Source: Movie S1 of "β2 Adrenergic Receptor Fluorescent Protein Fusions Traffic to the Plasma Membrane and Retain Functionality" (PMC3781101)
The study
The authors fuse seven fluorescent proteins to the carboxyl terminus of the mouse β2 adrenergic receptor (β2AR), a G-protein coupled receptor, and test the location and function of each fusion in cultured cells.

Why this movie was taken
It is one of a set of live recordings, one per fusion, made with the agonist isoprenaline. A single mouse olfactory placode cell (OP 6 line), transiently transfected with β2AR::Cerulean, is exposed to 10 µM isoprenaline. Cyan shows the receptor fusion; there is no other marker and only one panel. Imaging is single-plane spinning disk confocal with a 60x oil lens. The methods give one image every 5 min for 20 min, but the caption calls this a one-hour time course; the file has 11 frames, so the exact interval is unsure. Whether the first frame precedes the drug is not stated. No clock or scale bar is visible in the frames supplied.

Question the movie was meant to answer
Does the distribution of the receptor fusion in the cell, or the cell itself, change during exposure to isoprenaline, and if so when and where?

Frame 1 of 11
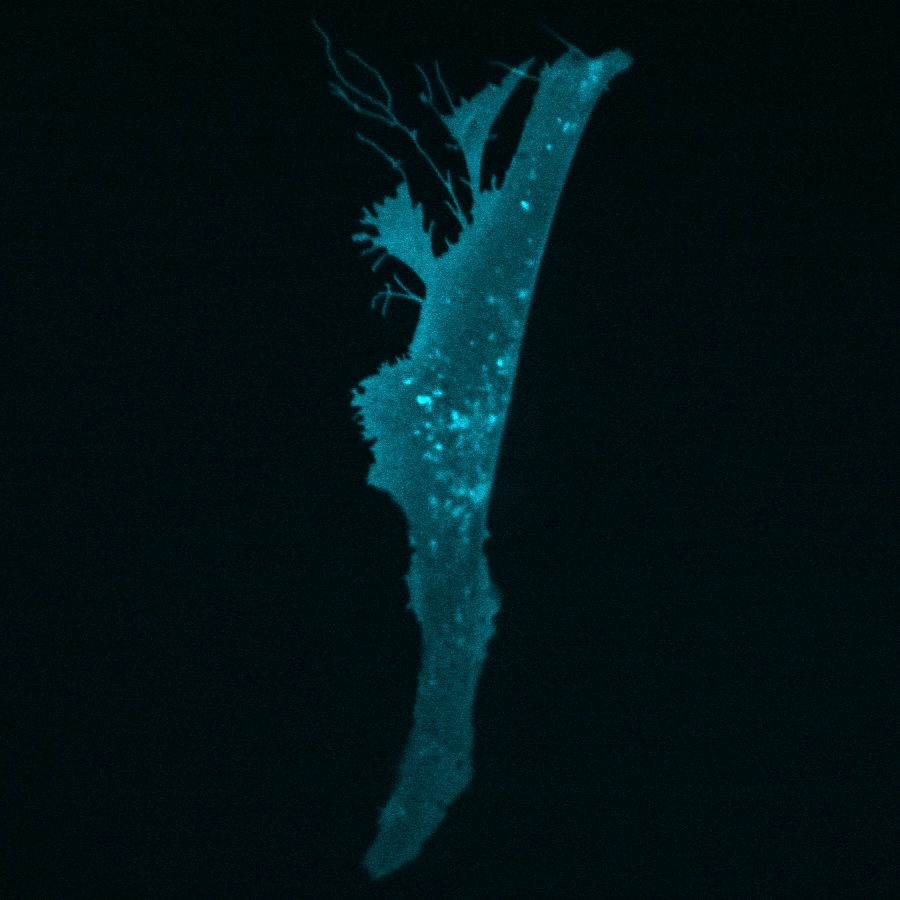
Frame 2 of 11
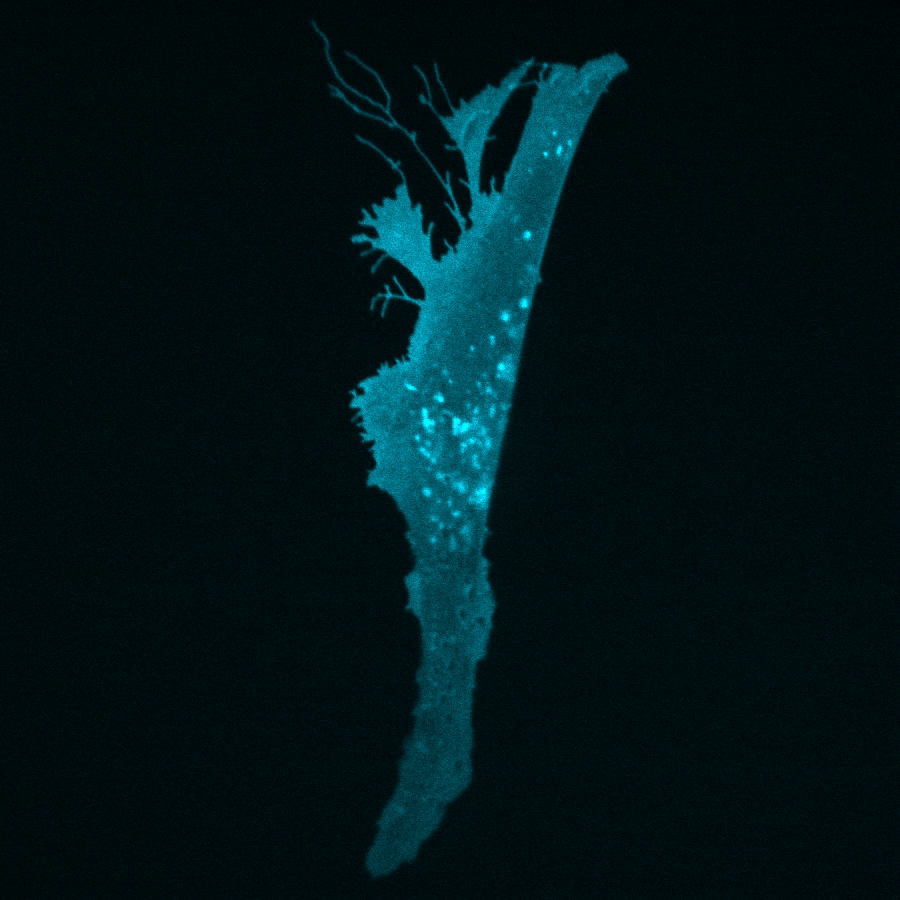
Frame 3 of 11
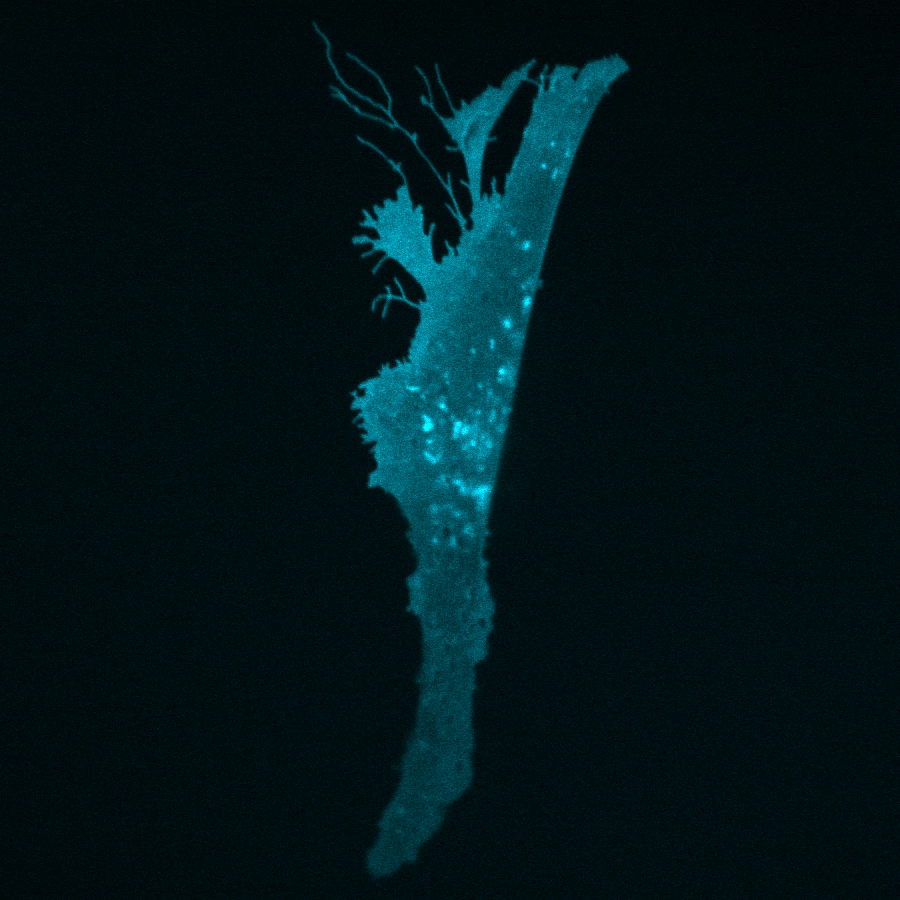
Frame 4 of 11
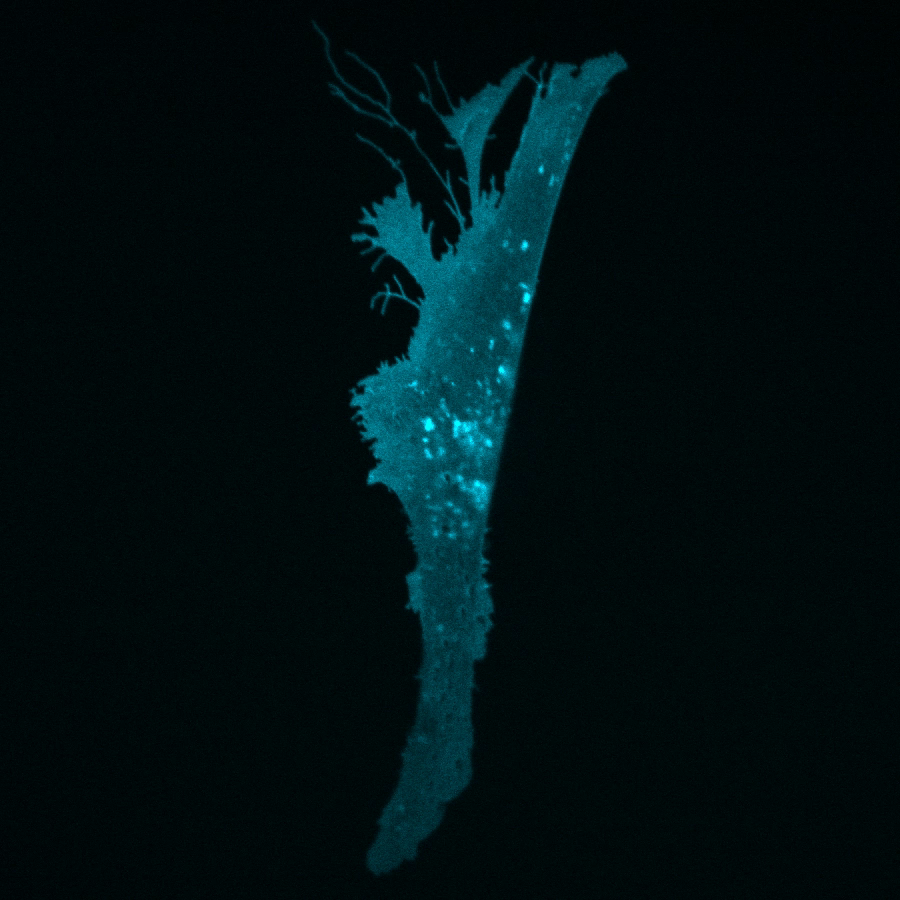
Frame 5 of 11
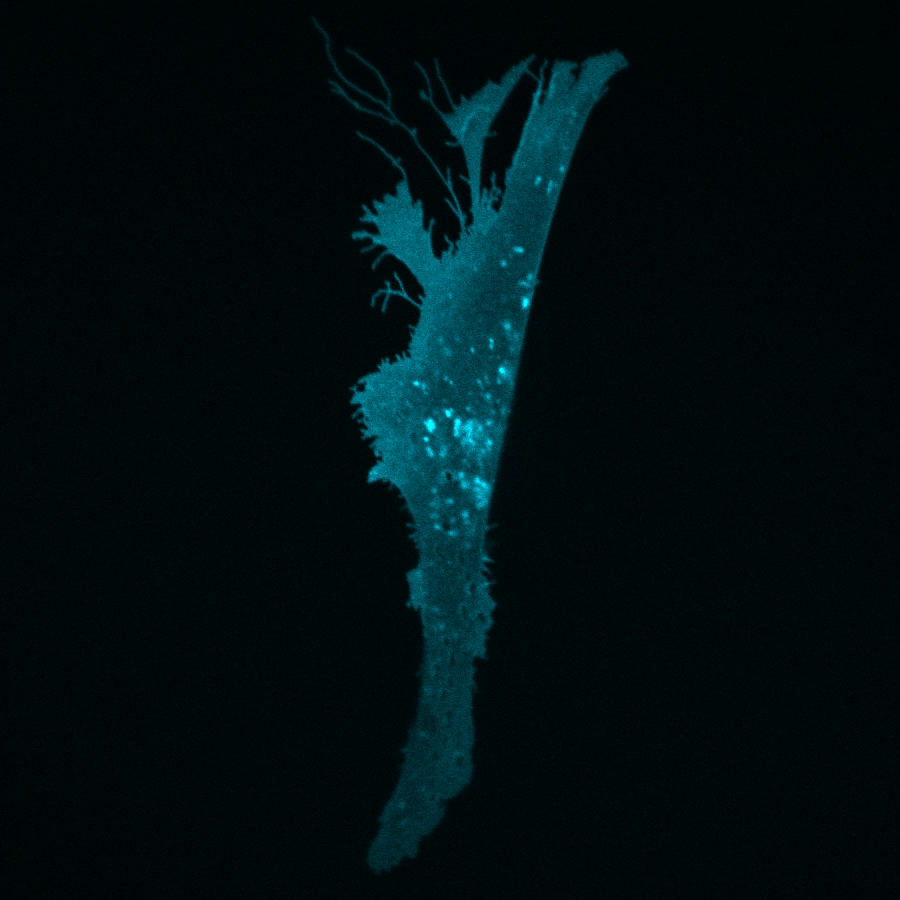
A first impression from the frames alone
Receptor-bearing puncta converge on the mid-body in a graded field while the arm's straight edge and outermost contact stay fixed. Seen: matched arm puncta all move toward the mid-body, most near the tip and hardly at all beside the central cluster, although the cell's ends and straight margin hold. The movement begins before the arm sheet visibly opens. Established: endosomes can be carried inward by dynein, and contracting actomyosin can drag cytoplasm. Inference: the graded field, with a nearly fixed point at the mid-body, looks like contraction or drainage of the arm's contents inside a still-anchored outline, more than independent vesicle runs. If so, the endosomes report internal mechanics before the edge shows retraction. A speed difference among dynein-driven endosomes remains possible early on.

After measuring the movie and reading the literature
Vesicles drift inward as a cell arm retracts
In one arm of one cell, eleven of eleven tracked receptor-bearing spots end up nearer the cell middle, those from the outer arm moving farthest, in a pattern that late in the movie looks like a shortening arm carrying its contents, although a few spots overtake others and the cause was not tested.

The tests that would settle the mechanism are absent: no second marker, inhibitor, fast imaging or hour-long control. The one test I could add, repetition in the other movies, came out negative: 0 of 5 show a comparable drift, including Teal, which I had thought similar by eye. That measure loses fast puncta and was not checked on the main movie, so it weakens rather than excludes repetition.

What is seen concerns one arm of one cell. All eleven tracked puncta end nearer the mid-body. Those starting near the tip and followed to the end move 104-117 px; three near the cluster move 11-18 px. Anchored side structures move no more than 3 px. 

From frame 5, 33 of 46 steps are inward and none outward; among puncta pairs with a clear difference, the farther one is faster in 117 and slower in 17. A linear field predicts left-out steps to 2.5 px against 5.3 px for a uniform shift. The inward slope survives removing the two most distal tracks and adding lateral position. This fits an arm whose contents shorten.

Several measurements go the other way. Early fits are poor (R2 0.34-0.60), C overtakes D, and K overtakes E. Later D outpaces C although slightly nearer the middle, so distance alone does not set speed. J moves more than H and I. The automatic score hardly favours a graded field. By frames 9-11 only six puncta remain, two of them distal. Independent runs therefore exist, which partly meets the first reader's own refutation criterion.

The claim that motion precedes visible opening is not supported: the tip sheet loses area in the first interval and a notch is visible in frame 2. Yet fill is then flat to frame 5 while puncta keep moving, and focus may contribute to the first drop, so the order is unresolved. The straight edge is fixed only sideways; a filopodium on it slides about 40 px inward, read by eye. The tip contact stays.

The paper says only 'dynamic remodeling of the cell' and growing puncta; Figs 1, 3, 4, 5, 7 and S3 show no drift analysis. Graded bulk retraction of docked mitochondria with a still proximal zone is published in axons (PMC5544698). What remains new is the tracer and the held tip, in one cell. My judgement: probably ordinary retraction of an attached arm carrying endosomes, on top of motor transport (about 60% for frames 5-11). Force and any link to isoprenaline are untested.

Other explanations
1. Independent dynein-driven endosome runs throughout. For: C passes D, K passes E, early R2 0.34-0.60, D outpaces C late; endosomes have retrograde motors (abstract). Speed could also vary with distance if runs simply end at the cluster. Against: 0 of 46 outward steps late and ordered pair speeds. About 28% as the main late cause, 55% early. 
2. Microtubule array moved inward with docked endosomes. Same field; a force mechanism inside the leading explanation; cannot be separated. 
3. Drift, focus or display. Against: anchored structures <=3 px. Focus may affect f1-2. About 3%. 
4. Edge-parallel cortical flow, some spots being surface folds. For: the filopodium slides and a ring forms beside it. About 9%. 
5. Cause of retraction: agonist, light or spontaneous. Cannot tell; margins also remodel without drug in S8, by eye.

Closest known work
Nearest, PMC5544698 (opened by keyword): after nocodazole, docked mitochondria in the distal 75 um of chick sensory axons retract in bulk with a graded velocity profile, stationary beyond 100 um. Same: graded inward organelle motion with a still proximal zone. Differs: axons, mitochondria, drug, and the growth cone itself retracts. What is left as new: only that the tracers are receptor-bearing puncta in an OP 6 cell arm whose tip contact holds, in one cell. 
PMC4179426 (opened by keyword): CB1 agonist triggers myosin II-dependent axon retraction leaving a thin membrane remnant. Differs: G12/13 coupling; no graded vesicle field in the passages read. 
PMC7759381 (opened by keyword): organelles and cytoskeleton co-move as a deformable gel in frog egg extract, with saltatory motion superimposed. Differs: cell-free extract. 
PMC7737607 (abstract only): retrograde endosome motors; basis of the main rival.

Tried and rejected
Automatic linking lost or swapped tracks near the tip, so tracks were hand-seeded, which may favour smooth motion. Automatic consensus score: graded only weakly better than uniform, equal or worse in f8-9 and f10-11. Automatic notch positions jumped between margins and fibres; not used. Posterior arm puncta too dim to track, so a mirror-image field is untested. Membrane texture not tracked. My first reading that Teal repeats the drift did not survive measurement; best-shift values there (30, 3, 4, 10 px) had near-zero score gains. Stage drift rejected.

